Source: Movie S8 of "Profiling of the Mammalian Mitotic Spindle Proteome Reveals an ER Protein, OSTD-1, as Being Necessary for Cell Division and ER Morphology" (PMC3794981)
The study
The authors took proteins found in isolated mammalian (CHO cell) mitotic spindles, identified their Caenorhabditis elegans counterparts, and used feeding RNAi to test them in early embryos. One candidate, OSTD-1, related to a transmembrane endoplasmic reticulum (ER) protein of the N-glycosylation machinery, was then filmed in more detail with several fluorescent marker strains.

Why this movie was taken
It is the control for the ER-marker experiments, to be compared with ostd-1(RNAi) embryos. A single early C. elegans embryo of strain WH327 expresses SP12-GFP (also written GFP-SP12), which marks the ER; the ER is continuous with the nuclear membrane. There is one greyscale panel, brighter where there is more marker. Imaging was by spinning disk confocal, on an agar pad, one image every 10 s; 125 frames would be about 20 min if none were dropped. The series is cropped, with no printed clock or scale bar. Which end is anterior is not labelled in the frames.

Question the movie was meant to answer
How is the ER arranged in a control embryo, and does its arrangement change over the course of the cell cycle?

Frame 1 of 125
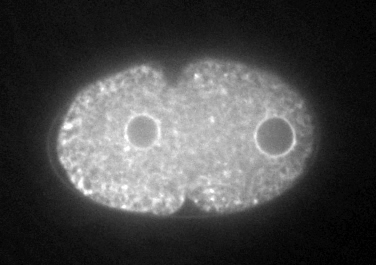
This is a one-cell C. elegans embryo, still a single cytoplasm despite its waist, and the SP12-GFP marker follows its ER, a continuous membrane network of tubules and sheets that includes the nuclear envelope. Other work on early C. elegans embryos shows that this network is remodelled each cycle, gathering into thicker structures and around the spindle as mitosis begins, then dispersing afterwards. The movie tests whether that happens in a control embryo, giving the baseline for ostd-1(RNAi).

The embryo is most likely at pseudocleavage, before mitosis. Two intact pronuclei, outlined by bright envelopes and excluding the marker from their interiors, lie far apart, and the cortex pinches in from both sides without any membrane dividing the cell. This fits the transient actomyosin furrow that accompanies polarization better than a finishing cytokinesis, which should leave small re-forming nuclei. The pronucleus near one pole is probably the sperm's, marking the posterior; the more central one is probably the oocyte's, on its way to meet it.

The ER is mainly a fine, diffuse mesh through the cytoplasm, with brighter clumps near the cortex, strongest at the presumed anterior end. No spindle-shaped ER accumulation is visible yet.

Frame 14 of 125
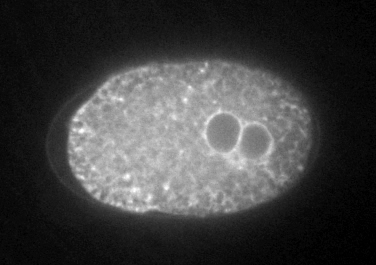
The pronuclei have met in the posterior half, which supports the earlier assignment of sperm pronucleus, posterior end and pseudocleavage. The oocyte pronucleus travelled from the anterior half, speeding up as it approached, while the sperm pronucleus moved only a little inward; they were in contact by frame 10, about 90 s after the start. This asymmetric, accelerating approach fits the known mechanism, in which dynein draws the oocyte pronucleus along microtubules from the sperm's centrosomes. The furrow relaxed without dividing the cell, so cortical contractility has eased.

Both envelopes remain intact and exclude SP12-GFP, so the embryo is probably in prophase. The ER is only starting to reorganize: its peripheral mesh is at most slightly coarser than at the start, but membrane has gathered beside the junction of the pronuclei, probably around a centrosome. A small ER ring with a marker-poor centre beside the sperm pronucleus before contact may have been another such site. The pair has not yet clearly centred or rotated.

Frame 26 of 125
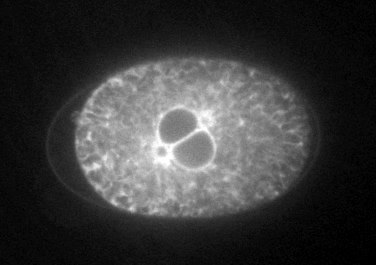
The joined pronuclei are now centring and rotating, bringing the centrosomes toward the long axis so that the spindle can form along it. Over about 2 min the pair moved from the posterior half to mid-embryo, fastest in the middle of the interval, then slowing. The rotation is incomplete: the two centrosomal sites still lie oblique to the long axis. In other work, dynein pulling on astral microtubules drives both movements.

The ER is gathering where those microtubules converge. SP12-GFP now marks a dense accumulation at each end of the pronuclear junction, and the anterior-side one surrounds a marker-free core, probably the centrosome, which supports the earlier guess. Faint radial strands suggest that ER is aligned or carried along the asters. Peripheral ER has coarsened into thicker strands at both poles, consistent with advancing prophase.

The pronuclei have flattened against each other and are now similar in size, but their envelopes still exclude SP12-GFP, so breakdown is not yet evident.

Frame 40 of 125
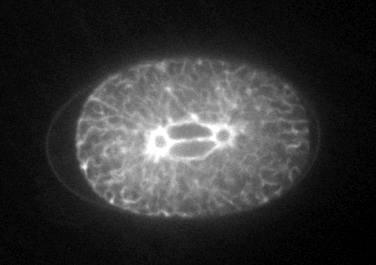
The embryo has aligned its centrosomes with the long axis and is probably entering prometaphase. The line joining them turned steadily, from about 40° off the long axis to about 20° after a minute and 5° now, and they moved slightly further apart, each a marker-free core ringed by dense ER. The posterior core is now clear too, which supports the centrosome interpretation.

The two pronuclei changed shape at different times. The sperm pronucleus narrowed into a wedge from about frame 29, partly perhaps through focus, whereas the oocyte pronucleus stayed rounded until about frame 35; within roughly 50 s after that both were narrow compartments between the poles. Their profiles shrank as well as changed shape, which suggests that the envelopes became permeable and nuclear volume was lost as microtubules began to act on them. SP12-GFP cannot show permeability directly. The membranes persist, including the partition between the pronuclei; in other work, C. elegans envelopes are fully dismantled only around the metaphase-to-anaphase transition (PMC7544505).

ER continues to gather at the poles and along the envelopes, while the remaining network forms thicker strands, many radiating from the asters. This is the cell-cycle remodelling expected in a control.

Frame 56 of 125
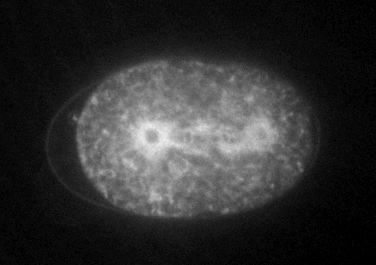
The embryo has passed through metaphase and anaphase and is probably entering telophase. The membrane between the pronuclei opened in the middle at frame 42, leaving stubs toward the poles, and had mostly cleared by frame 43, so one compartment persisted with ER-rich membranes flanking the spindle. In other work this gap appears as the chromosomes align and lets the parental sets mingle on one plate (PMC7544505). The spindle first shifted posteriorly, then lengthened by about half after frame 45. Its posterior pole led and swung from side to side while the anterior pole moved little until late. In other work, stronger posterior cortical pulling on astral microtubules, through GPR-1/2, LIN-5 and dynein, displaces and rocks the spindle this way.

The peripheral ER is now dispersing: from about frame 49 its thick radial and peripheral strands gave way to a finer, granular mesh, consistent with falling CDK1 activity at mitotic exit. The ER around the poles loosened its edge but stayed dense. The flanking membranes drew together as the spindle narrowed, and from about frame 53 SP12-GFP crossed the spindle interior in bars, so ER is entering a space it had been kept out of. Two small SP12-GFP-rimmed profiles there probably mark nuclear envelopes re-forming around separated chromosomes, which are unlabelled. No clear cytokinetic furrow is visible yet.

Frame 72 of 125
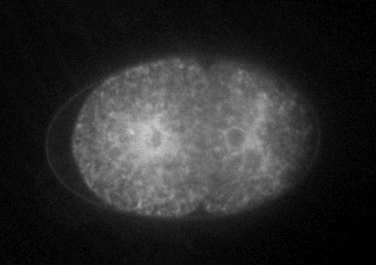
The embryo is completing cytokinesis while rebuilding two nuclei. The SP12-GFP-rimmed profiles grew from slits at frame 57 to rounded, marker-free compartments more than twice as wide by frame 69, confirming that they were re-forming nuclei. The ER probably supplied the envelope membrane, while restored nuclear import and chromatin decondensation drove swelling. At frame 72 the anterior nucleus has probably left the focal plane, and the posterior one looks smaller for the same reason.

Opposing furrows appeared from about frame 57 and stayed shallow at the surface, slightly posterior of the middle, predicting a larger anterior cell, as the displaced spindle would specify. Shallow notches do not mean that ingression has stopped. In this study's control embryo with a plasma-membrane marker, a thin double membrane crosses the cell and closes about 20 frames after chromosomes separate, while the outline hardly indents. This embryo is past the equivalent stage, so the partition is probably closing or closed, although SP12-GFP cannot show it.

The posterior centrosome flattened across the spindle axis and its ER spread into a transverse band, whereas the anterior core stayed rounder for longer. In other work the posterior pericentriolar material disassembles in the same lopsided way, with stronger posterior cortical pulling (PMC5829501), so the ER probably follows that deformation. Anterior polar ER stays dense but is loosening into a finer mesh.

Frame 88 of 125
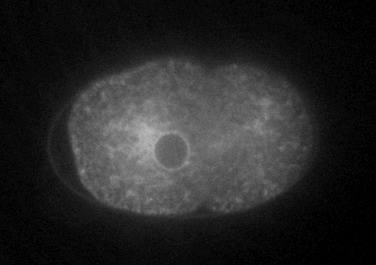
The embryo is now probably two cells in interphase or nearing it, each with a rebuilt nucleus. No partition is visible, but SP12-GFP does not mark plasma membrane. The surface notches stayed shallow over a nominal 160 s and broadened slightly, as they do in this study's plasma-membrane control after its partition has closed, so they give no sign that cytokinesis failed.

The anterior nucleus came back into focus by frame 75, then its profile widened by about half, probably through nuclear import and envelope growth fed by connected ER, with focus contributing. The two nuclei drew apart, the anterior one settling against the ER-rich centrosomal region on its anterior side, probably drawn by dynein along microtubules. In the study's tubulin control, the anterior aster likewise stays beside the anterior nucleus. The posterior nucleus shrank and faded by frame 85, most likely leaving the focal plane.

The anterior centrosomal core shrank against the nucleus and was lost, and the posterior ER band dispersed into fine mesh, although dense ER persists on the anterior nucleus's anterior side. This is consistent with continued mitotic exit.

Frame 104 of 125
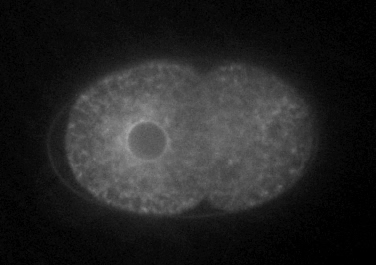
The two cells, an anterior AB and a posterior P1, are rounding up against each other, and AB is probably still in interphase. The paired notches have sharpened into clefts as AB rounded, and a subtle difference in SP12-GFP now separates the two sides between them, which supports a complete partition although the plasma membrane is unmarked.

AB's nucleus moved steadily toward the middle of its cell, and its profile widened by about 10-15%, consistent with continuing import and envelope growth. Astral microtubules and dynein probably centre it. The dense ER on its anterior side is less lopsided than before, about 30% brighter than the ER behind the nucleus where it had been over 40% brighter, as the old centrosomal accumulation spreads around the envelope.

AB's peripheral ER is still a fine mesh. A few short strands show near the cortex, but the network has not become measurably coarser over this interval, so the ER gives no clear sign yet that mitotic entry has begun. The envelope is intact. P1's nucleus is only just coming back into view as a faint disc.

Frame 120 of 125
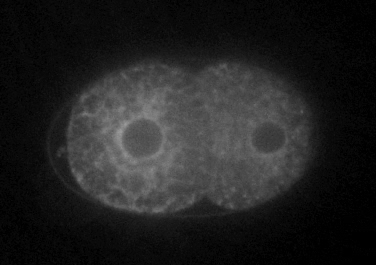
AB is probably entering prophase, ahead of P1. From about frame 109 its peripheral ER gathered into thicker strands around marker-poor gaps, clearest from about frame 115, while P1's ER coarsened little. The change lasts after AB's nucleus returns to full width, so focus alone does not explain it. It resembles the coarsening before the first mitosis and suggests that the ER is remodelled again with the second cell cycle. In other work, AB divides about two minutes before P1, partly because it inherits more PLK-1 and because P1's DNA replication checkpoint is more active (PMC7859328).

The dense ER around AB's nucleus is now spread almost evenly, with no marker-free cores, so the positions of its centrosomes cannot be read from SP12-GFP. Both nuclei still exclude SP12-GFP behind intact envelopes, so breakdown has not begun. AB's nucleus narrowed and recovered, probably through focus drift. P1's nucleus became clear by frame 107, and its profile widened as it edged toward mid-cell, reflecting focus and possibly growth. A small SP12-GFP-positive body beside AB is probably a polar body, supporting the anterior assignment.

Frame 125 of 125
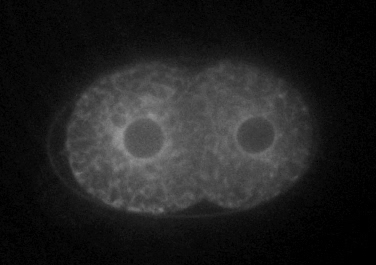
AB is probably still in prophase with P1 behind it, and the movie ends before either nucleus breaks down: each envelope stays continuous and excludes SP12-GFP. P1's nucleus moved steadily toward the AB boundary, by about a third of its diameter over a nominal 50 s, which brings it to the middle of P1, while AB's barely moved. Dynein pulling on centrosomal microtubules probably drives this. It fits the centration that accompanies P1's nuclear-centrosomal rotation in other work, but no rotation can be seen without resolved centrosomes.

AB's peripheral ER keeps its thick strands and gaps, while P1's mesh remains finer and has hardly changed. AB's dense ER is now strongest on the nucleus's anterior side, with a weaker lateral patch; this may mark a centrosome, but no marker-free core confirms it.

Overall, the control ER gathered around centrosomes and spindle in the first mitosis, dispersed at exit, and coarsened again as AB approached its next mitosis, supporting cell-cycle-linked remodelling.

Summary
The ER is one continuous membrane network that includes the nuclear envelope, and this embryo remodelled it as the cell cycle advanced. Times are nominal, at 10 s per frame.

At the start, during pseudocleavage, the ER was mostly fine mesh with cortical clumps. The pronuclei met by about 1.5 min, then centred and rotated by about 6.5 min, probably drawn by dynein. Meanwhile, SP12-GFP gathered around the centrosomes and into thick peripheral strands. Most of the membrane between the pronuclei cleared by about 7 min, while ER persisted around the spindle. The spindle moved posteriorly, elongated and rocked.

From about 8 min the strands gave way to finer mesh, ER then crossed the spindle interior, and from 9–10 min envelopes re-formed around two nuclei. Polar ER stayed dense longer and loosened gradually from about 10.5 min. Furrows appeared from about 9.3 min and probably produced AB and P1 within the next few minutes, although no partition was marked. AB's ER coarsened again from about 18 min, more than P1's. The movie ended near 20.7 min with both nuclei intact.

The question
The movie clearly shows that ER arrangement changes with the first cell cycle, and partly shows that the change repeats. Fine mesh (frame 1) became thick strands and pericentrosomal accumulations (frames 14–40), then spindle-flanking membrane (from frame 43). Dispersal followed at mitotic exit, first in the periphery (frames 49–53) and later around the centrosomes (frames 64–88), and AB coarsened again in its presumed prophase (frames 109–125).

The second cycle is incomplete because no envelope broke down. Stages are inferred from nuclei and spindle-region shape, since chromosomes and microtubules are unlabelled. Steady dimming from the first frame, probably bleaching, and focus drift limit comparison of ER amounts. Surface notches cannot show how far cytokinesis has gone. One control embryo cannot show variability or what ostd-1(RNAi) changes.

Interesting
First, thick ER strands appeared while the nuclear envelopes were intact, in P0 (frame 26) and later AB (frames 109–125). Early mitotic kinase activity might reshape ER before envelope breakdown; in early Drosophila embryos, mitotic ER reorganization relies on cyclin A (PMC4331435). The order is fairly certain, the cause is not. Film SP12-GFP with mCherry-histone and a CDK1 activity sensor, then inhibit CDK1 acutely.

Second, ER beside the posterior centrosome spread into a transverse band while the anterior centrosome kept a rounder core (frames 64–72). I am fairly sure of the asymmetry: posterior pericentriolar material deforms across the short axis in other work (PMC5829501), and microtubules form the same posterior bar in this study's tubulin control. What is open is whether the ER is pulled along by the centrosome material or held by astral microtubules. Image SP12-GFP with a centrosome marker in three dimensions, with and without gpr-1/2(RNAi).

Third, membrane between the pronuclei opened in the middle and cleared by frame 43 while membrane flanking the spindle persisted. In other work, PLK-1 disassembles the lamina and this gap lets the parental chromosomes mingle, so that each daughter has one nucleus rather than a pair (PMC7544505). I am fairly sure of the pattern, but not of where the membrane went; stubs near the poles (frames 42–43) suggest that it retracted into the polar ER. Photoactivate an ER marker in the partition and follow it through metaphase.

